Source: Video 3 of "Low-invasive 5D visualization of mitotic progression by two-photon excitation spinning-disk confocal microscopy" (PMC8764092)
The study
The authors build a two-photon spinning-disk confocal microscope that switches between two near-infrared lasers and splits the emission, giving four channels. They film dividing human HeLa cells and tobacco BY-2 cells in 3D over time, and use linear unmixing to separate overlapping fluorophores.

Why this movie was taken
It is the four-colour test. Tobacco BY-2 cells in mitosis stably express H2B-sGFP (chromosomes), mCitrine-β-tubulin (microtubules) and mCherry-CenH3 (centromeres), and are stained with FM1-43, a lipophilic dye that labels membranes and can also stain debris. The text does not say which display colour is which marker. Single panel: a 3D rendering in a wireframe box, presumably after unmixing. Excitation 960 and 1040 nm; stacks 25 µm thick, 0.5 µm steps, one every 60 s. The printed clock runs from 00.0 to 22.0 min; no scale bar. The file has more distinct frames than time points, so some may not be new time points.

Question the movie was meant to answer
How do the four labelled components change in shape and position in 3D as a plant cell divides, and can they be told apart?

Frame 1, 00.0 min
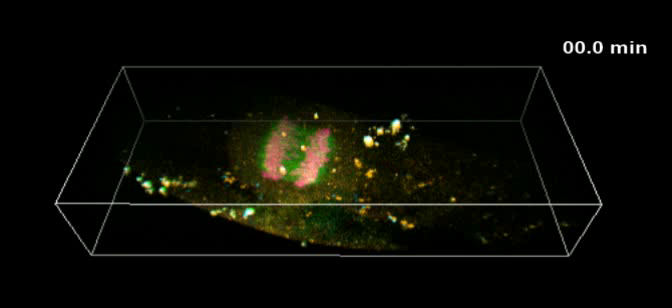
This tobacco BY-2 cell is in anaphase: its sister chromatids have already separated into two sets moving toward opposite poles. Plant cells have no centrosomes, so microtubules self-organise into a broad, barrel-shaped spindle. Kinetochores assemble on CenH3-marked centromeres and are pulled poleward by shortening fibres, while the chromosome arms trail behind. In plant cells generally, the microtubules left between the sets then become the phragmoplast, which guides vesicles to build a cell plate outward to the parental wall. The experiment asks whether chromatin, centromeres, microtubules and membranes can be followed separately in 3D through this sequence.

The marker assignments are inferred from shape. The two facing plates are most likely H2B-labelled chromatin, and their ragged inner edges fit trailing arms. The signal filling the gap between them and capping their outer sides fits β-tubulin in the midzone and the remaining poleward fibres. CenH3 should lie at the poleward faces, but I cannot resolve it as separate dots here. The bright specks scattered through the cytoplasm and near the cell edge may be FM1-43-stained endosomes or debris, or autofluorescent organelles; a few seem to overlie the spindle, though the projection could superimpose them. No cell plate is visible between the sets yet.

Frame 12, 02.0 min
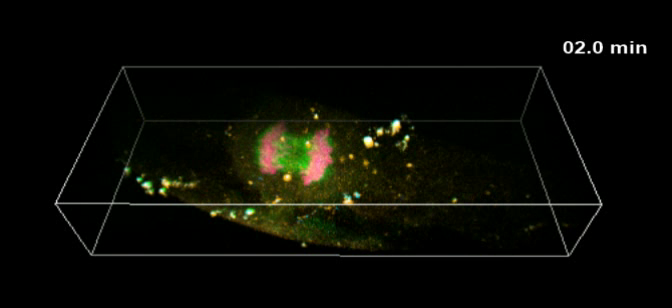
The cell is moving from mid to late anaphase, and its microtubules are shifting from chromosome pulling toward building the phragmoplast. The two chromatin sets draw further apart, modestly, and the trailing arms that reached into the gap shorten toward their own set. At the same time tubulin signal between the sets becomes brighter and denser, most clearly by 2 min, while only thin caps remain on the poleward sides. Probably kinetochore fibres are depolymerising and freed tubulin is joining antiparallel interzonal bundles, whose sliding could also help separate the sets. Retreating arms uncovering the midzone may add to the brightening. No cell plate is discernible yet.

The specks now separate into two groups. Clusters at the cell edge stay put, fitting debris or wall-bound dye, whereas many cytoplasmic specks relocate within a minute, fitting organelles carried by actin-myosin streaming. Some appear as displaced two-colour pairs, perhaps because they moved between sequential exposures.

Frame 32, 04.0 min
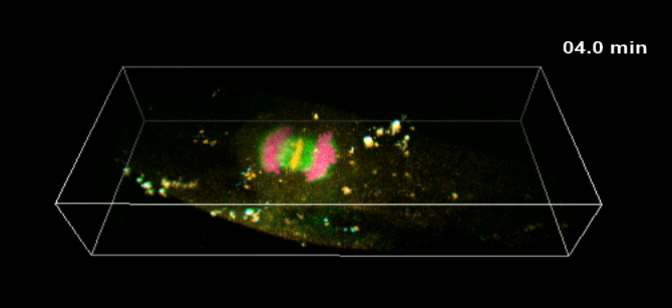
The cell has begun cytokinesis: the microtubules between the daughter chromatin sets now work as an early phragmoplast, and a cell plate is assembling at its midplane. A membrane band absent at 2 min appears patchy and faint by 3 min, then bright and nearly continuous by 4 min. It spans most of the tubulin array's width from the start, so vesicles are probably arriving and fusing at many midplane sites at once. Tubulin flanks the plate on both sides, brightest close to it, as expected if microtubules point their plus ends inward and kinesins carry vesicles there.

This band is the best evidence yet for which signal is FM1-43. Many mobile cytoplasmic specks share its signal, favouring dye-loaded endosomes. In other BY-2 work, both endocytosed and Golgi-derived membrane have been proposed to feed the plate; I cannot see individual deliveries here.

The chromatin sets barely separate further, but their inner edges smooth as arms retract, suggesting anaphase is giving way to telophase. The plate remains far from the parental wall.

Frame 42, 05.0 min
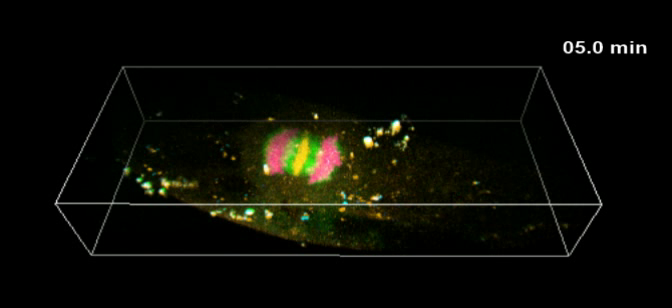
The cell is consolidating its young cell plate and starting to widen it, while chromosome separation has almost stopped. The FM1-43 band becomes brighter, more even and roughly a tenth longer edge to edge over this minute. That fits continued vesicle fusion filling gaps in the existing disc and adding membrane at its rim. Tubulin still flanks the plate on both sides and reaches about as far as its edges, so the plate appears to grow with the phragmoplast. The array has not yet hollowed into the ring that in other plant cells leads later outward growth.

The chromatin sets keep nearly the same spacing, as expected if anaphase is ending. The sets, microtubules and plate shift slightly together while the edge clusters stay fixed, so the apparatus is probably being carried within the cytoplasm. Many cytoplasmic specks relocate again, and one bright body now lies beside a chromatin set, probably a streaming organelle, though projection could place it there.

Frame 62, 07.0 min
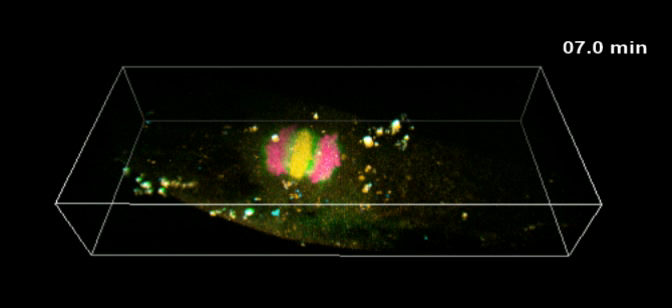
The phragmoplast is now expanding its cell plate outward, so by 7 min the plate is about as wide as the chromatin sets. The FM1-43 band lengthens by roughly a quarter to a third over two minutes, in step at 6 and 7 min, which fits vesicles continuing to fuse at its rim. The band also becomes about twice as broad. A flat disc simply growing at a fixed oblique angle should broaden no faster than it lengthens, and the phragmoplast as a whole gets no wider, so vesicles and membrane tubules gathering around the plate, or some tilt, probably contribute. It need not mean a thicker sheet.

Tubulin narrows to thinner strips between the plate and chromatin. Microtubules may be shortening or disassembling behind the growing plate, but the broader membrane signal could also hide them, and no hollow ring is resolved.

The chromatin sets hold their spacing and lose some of their ragged trailing outline without shrinking, consistent with telophase. The bright body beside one set is no longer in its earlier place; a similar one appears farther along the set's edge, then over it, favouring a moving organelle.

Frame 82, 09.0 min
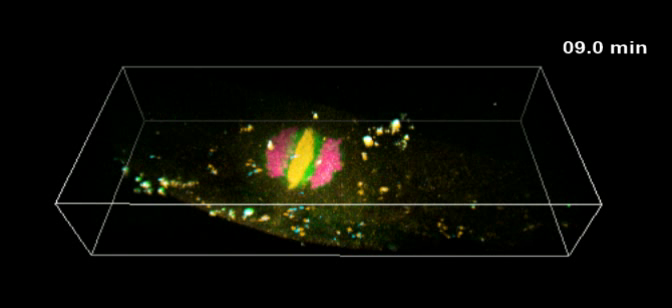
The phragmoplast keeps driving the cell plate outward, and by 9 min the plate spans slightly more than either chromatin set. The FM1-43 band lengthens by roughly a quarter over two minutes, in step at both 8 and 9 min, while its middle gets no broader. Membrane is therefore probably being added mainly at the rim. The band's tapered, more slanted outline fits a disc seen obliquely and perhaps tilting, though uneven rim growth could contribute.

Tubulin again forms clear strips along both faces of the plate, prominent near one end by 8 min and almost reaching both ends by 9 min. This weakens my earlier suggestion that the array was disassembling; overlying membrane signal or viewing angle probably hid some of it. Microtubules appear to extend with the rim, but no central clearing or ring is resolved.

The chromatin sets hold their spacing and remain compact, without obvious decondensation. Cytoplasmic specks continue to relocate, but the bright body lingers beside one set, so it is not streaming freely.

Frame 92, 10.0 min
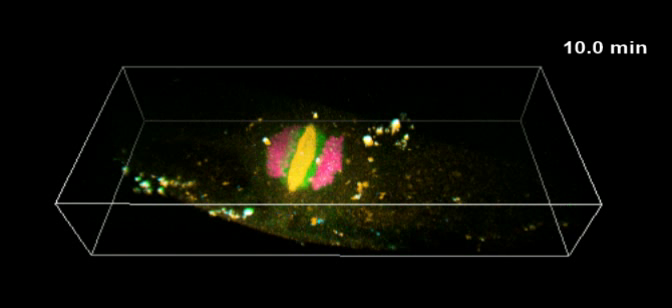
The phragmoplast continues to push the cell plate outward, and both ends of the plate now project a little farther beyond the chromatin sets. The FM1-43 band lengthens by a bit under a tenth in this minute, perhaps slightly slower than before, though one interval cannot establish a trend. Its middle broadens little, while the narrow tip nearer the visible cell edge becomes fuller and blunter. Vesicle fusion is therefore probably still concentrated at the rim, filling a margin that had been uneven, although a tilting disc could look similar.

Tubulin remains along both faces almost to the plate's ends, so microtubules still accompany the rim; no central clearing is resolved. The chromatin sets keep their spacing and stay compact, with no clear decondensation.

Many specks near the cell edge have dispersed or left the imaged volume, consistent with streaming organelles. One bright body shifts from overlying a chromatin set to just outside it, while another stays beside the opposite set's inner edge, perhaps held by the phragmoplast.

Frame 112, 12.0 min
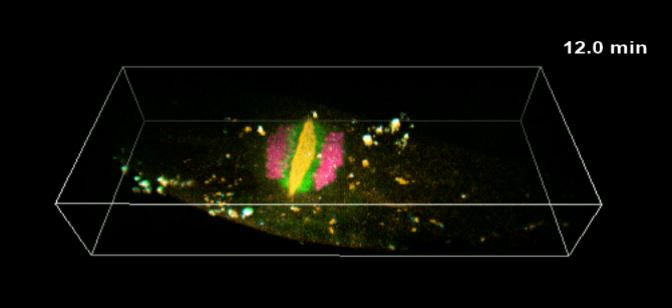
The phragmoplast is still enlarging the cell plate, and its microtubules now stand out most near the advancing edges. The FM1-43 band gains roughly an eighth in length over two minutes, about evenly between them, so vesicle fusion at the rim probably continues more slowly than during the 7-9 min growth. By 12 min the band is slimmer with pointed ends. This weakens my suggestion that the blunter tip at 10 min meant a filled-in margin; a tilting disc or irregular rim is more likely.

Tubulin brightens and bulges around the plate's end nearer the visible cell edge, especially by 12 min, while the membrane tip projects slightly past it. Microtubules may be concentrating at the growing margin, an expected step toward a ring, but the slimmer plate also uncovers more of them, and tubulin persists along the middle.

The chromatin sets keep their spacing and remain compact. The bright body stays beside one set's inner edge while other specks relocate, so it is probably retained there.

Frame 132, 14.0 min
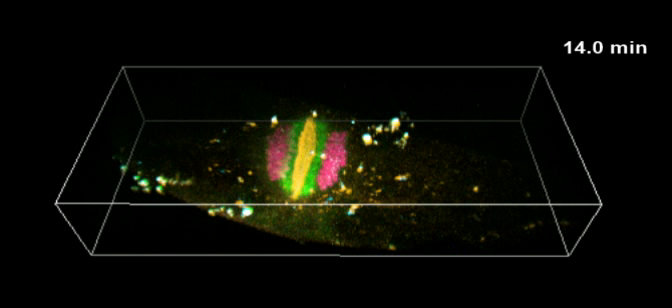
The phragmoplast is still extending the cell plate, but the FM1-43 band gains only about 5% in length over these two minutes, less than half the gain of the previous two. This need not mean that vesicle delivery is failing: in untreated BY-2 cells plate area grows at a roughly constant rate, so the diameter gains less and less (PMC2490694). Some growth may also be along the line of sight.

The membrane band slims slightly, yet the phragmoplast as a whole does not narrow and the chromatin sets keep their orientation. That favours membrane consolidating in the plate over the whole apparatus turning edge-on.

As the membrane covers less of them, the microtubules appear as continuous strips along both faces. Tubulin is still brightest as two lobes flanking the end nearer the visible cell edge, and these lobes advance slightly with the tip. This supports microtubule enrichment at the growing margin, but no cleared centre is resolved.

The outer edge of the brighter chromatin set shifts a little toward its pole, and neither set clearly decondenses in this interval. The bright body stays at that set's inner edge while cytoplasmic specks rearrange, so it still appears retained there.

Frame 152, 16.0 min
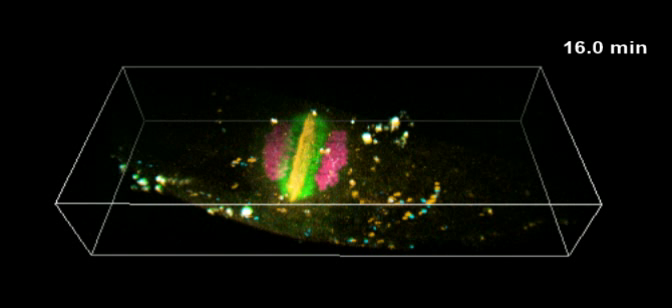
The phragmoplast continues to enlarge the plate, but slowly: the FM1-43 band gains roughly a twentieth in length over two minutes. Its width swells by 15 min and shrinks again by 16 min, so this is probably vesicle load or tilt, not lasting thickening. The plate's tip farther from the visible cell edge now reaches a speck that has not moved since the start and is probably wall-bound, so this end may be nearing the far wall or the edge of the imaged volume, though projection could align them. Tubulin still borders both faces, strongest around the end nearer the visible cell edge, and no cleared centre is resolved.

Both chromatin sets extend a little farther toward their poles. The brighter one has also spread since 10 min at about constant total H2B signal, an early sign of chromatin loosening into a daughter nucleus. Pale points now stand out on it more than the H2B texture does. They are probably CenH3-marked centromeres, because the study's three-marker BY-2 movie shows similar points on chromatin.

Organelle traffic is also clear. By 16 min many specks line up along a curved path in the cytoplasm beyond that set, several as displaced two-signal pairs, which supports movement along a shared route, probably an actin-lined strand or the margin of a vacuole. A bright body still hovers between plate and chromatin, so it seems confined rather than fixed.

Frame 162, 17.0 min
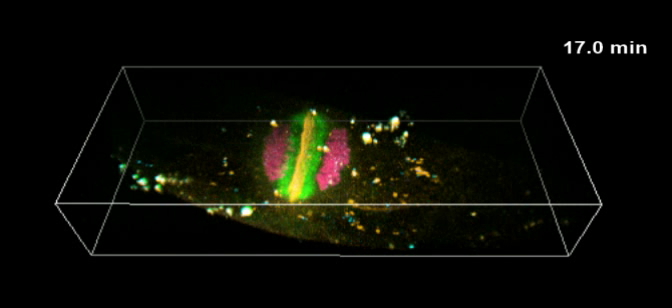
The phragmoplast is still in place, but the cell plate gains no clear visible length this minute. The FM1-43 band loses about a third of its width through the middle and begins to dim there, while the phragmoplast as a whole stays nearly as wide and the chromatin sets keep their orientation. A disc turning edge-on should have narrowed the whole array, so the membrane itself is probably thinning or consolidating.

Tubulin now shows as fuller strips along both faces, and its lobe on one face of the end nearer the visible cell edge reaches a little wider. The slimmer membrane uncovers some of this, but enrichment at the margin remains plausible. Tubulin along the middle argues against a clearly emptied centre in this view.

The chromatin sets change little within the minute, but their outer edges are now about a fifth farther apart than at 5 min while the gap between them has widened less. The sets have therefore broadened toward the poles, as expected if daughter nuclei are forming.

Organelle traffic remains fast: the curved row of specks breaks up within a minute, and a new cluster appears farther inside the cytoplasm. A thin, smooth FM1-43 arc shows more clearly near the former row. It may be a vacuolar membrane or a membrane-rich strand, which modestly supports traffic around a vacuole. The bright body between plate and chromatin barely moves, so it still looks confined.

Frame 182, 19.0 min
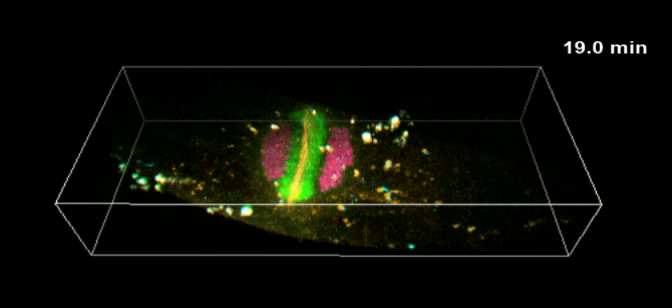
The phragmoplast keeps its microtubules engaged along a plate that gains no clear visible length over these two minutes, while the plate itself matures. The FM1-43 band loses about half its width through the middle, dims most toward the end farther from the visible cell edge, and bends slightly by 19 min. The array around it stays equally wide, so turning edge-on is unlikely to be the main cause; a young, still flexible plate thinning from a swollen membrane network fits better. Tubulin widens along both faces and flares around the far end, so both margins carry prominent microtubules. This fits continued work at the rim, although tubulin persists along the middle and no ring is resolved.

The chromatin sets keep expanding toward their poles: each gains area, by nearly a tenth or more, while its H2B signal becomes more dilute and the total does not fall. That is early decondensation as daughter nuclei form, rather than bleaching or movement alone. Small pale points are scattered over the brighter set and fainter over the other. Most are probably CenH3-marked centromeres, though a few larger ones could be overlying organelles.

The FM1-43 arc fades, and a diffuse streak lies closer to that brighter set by 19 min, with two-signal specks along it. Such rapid remodelling favours a cytoplasmic strand over a fixed vacuolar boundary. The paired bright bodies beside the plate remain confined.

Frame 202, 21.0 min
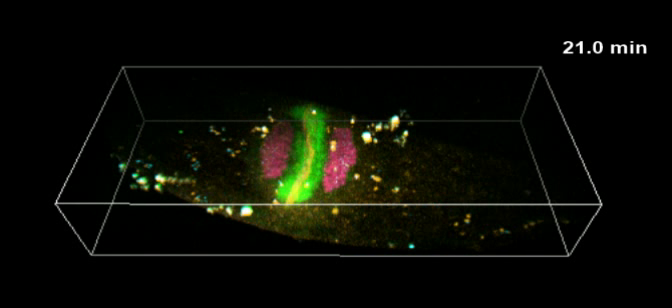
The cell plate appears to be maturing unevenly: its middle thins and buckles while membrane stays concentrated at the end nearer the visible cell edge. By 20 min the FM1-43 band has narrowed to a fine line through the middle and toward the far end, where it is hard to trace by 21 min, and what remains is distinctly wavy. Rotation of a flat disc would not produce such waviness, so this strengthens the idea of a still flexible plate. Stationary stained debris dims only slightly, so bleaching alone does not explain the loss. In other plant cells excess membrane is recycled as the tubular network becomes a sheet (PMC8825336), and plates are often wrinkled before joining the parental wall and stiffening. Older membrane is probably consolidating here while the near rim still receives vesicles, although dye access could also differ along the plate.

Tubulin is strongest around that membrane-rich end and still flares at the far end, fitting continued rim activity, but it persists along the middle.

The chromatin sets spread slightly farther toward their poles as their H2B signal grows more dilute, continuing early decondensation. Pale points recur over both sets and are clearest in the brighter one, probably centromeres. The diffuse streak disappears within a minute, supporting a transient strand, while the confined body slides along the chromatin's inner edge.

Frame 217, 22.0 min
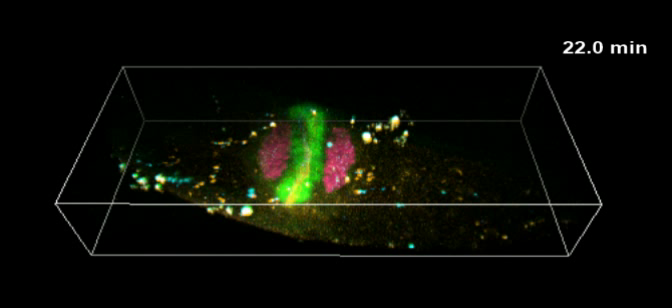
The phragmoplast now looks more strongly polarised toward its margins, as expected when microtubules are lost behind a growing plate and retained at its rim. Tubulin forms a fuller, rounder lobe around the plate's end nearer the visible cell edge, and the flare at the far end also brightens. The middle changes little in this minute, but part of one face is about a fifth dimmer than at 20 min. This is the best hint yet of central clearing, but tubulin persists there and no ring is resolved.

The FM1-43 band is lost through the far half but stays bright within the near lobe, probably because vesicles still arrive there while older membrane consolidates. A thin, wavy line still marks the plate through the middle and faintly toward the far end, so the plate has not disappeared. The line shows a paler mixed signal, probably residual dye that the colour separation assigns partly to the CenH3 channel. Fusion with the parental wall is not visible.

The chromatin sets remain broad, rounded masses with diluted H2B signal, as in early daughter nuclei. Pale points persist within them. They are probably centromeres, but that channel also picks up plate and organelle signal, so not every point can be trusted.

A single-signal spot now occupies the former place of the two-signal body beside one set, so my "confined body" may be successive organelles. New displaced pairs near both sets again fit rapid streaming between exposures.

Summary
Without centrosomes, this BY-2 cell converts its spindle into a phragmoplast, whose microtubules guide vesicles to build the new partition. At 0-2 min the chromatin sets separate while tubulin strengthens between them. FM1-43 membrane appears at the midplane by 3 min and forms a nearly continuous plate by 4 min, flanked by tubulin. The plate widens quickly to about 9 min, passing the chromatin sets, then more slowly, much as expected if its area grows at a constant rate, as reported for BY-2 (PMC2490694). Visible elongation stops at about 16-17 min, when the far tip reaches a stationary, probably wall-bound speck; growth along the line of sight could continue. Tubulin extends with the plate and becomes prominent at its margins, but it persists along the middle and no ring is resolved. From 17 to 22 min the membrane band thins, buckles and loses FM1-43 signal in its middle and far half, staying bright at the near end. The chromatin sets change from ragged slabs to broader masses: between 5 and 21 min each grows by well over half in projected area as its H2B signal becomes more dilute, consistent with early decondensation into daughter nuclei. Fusion with the parental wall is not seen.

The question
The movie answers it largely for three components and partly for the fourth. My assignments are inferred from shape and behaviour, but the study's three-marker BY-2 movie shows the same pattern. Chromatin separates, loses its trailing arms, then broadens toward the poles and dims (0, 5, 17 and 21 min). Tubulin fills the midzone, then flanks the plate and favours its margins (2, 5, 12 and 22 min). FM1-43 membrane appears by 3-4 min, widens, then thins and wrinkles (12 and 21 min). CenH3 is probably seen as pale points on the chromatin, increasingly distinct from the H2B texture and clearest in one set after about 16 min; comparable points lie on chromatin in the three-marker movie. Separation is incomplete, because organelles and, at 22 min, part of the plate also appear in that signal, and plate and tubulin overlap at one end. Single-channel views would settle both.

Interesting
First, the plate spans most of the phragmoplast's width when it appears at 3-4 min, suggesting vesicle fusion at many midplane sites. I am moderately sure, because one-minute sampling could miss a small start. Faster imaging of the cytokinetic syntaxin KNOLLE with FM1-43 would test it.

Second, the membrane band narrows to a fine line between 16 and 20 min while the phragmoplast around it keeps its width, and it is wavy by 21 min. It may be a flexible, maturing membrane losing excess material. I am fairly sure that the apparatus turning edge-on does not explain this, but not of the cause. Stained debris dims only slightly, so general bleaching is a poor explanation; changing dye access could contribute. Clathrin and callose markers, with endocytosis inhibited, would test retrieval and stiffening.

Third, membrane and tubulin stay concentrated at the end nearer the visible cell edge at 21-22 min, while the other end keeps mainly tubulin. This may be polarised plate expansion, with the two ends at different stages. Confidence is low, given the viewing angle and uneven depth. Face-on imaging through wall attachment, with EB1 and vesicle markers, would test it.

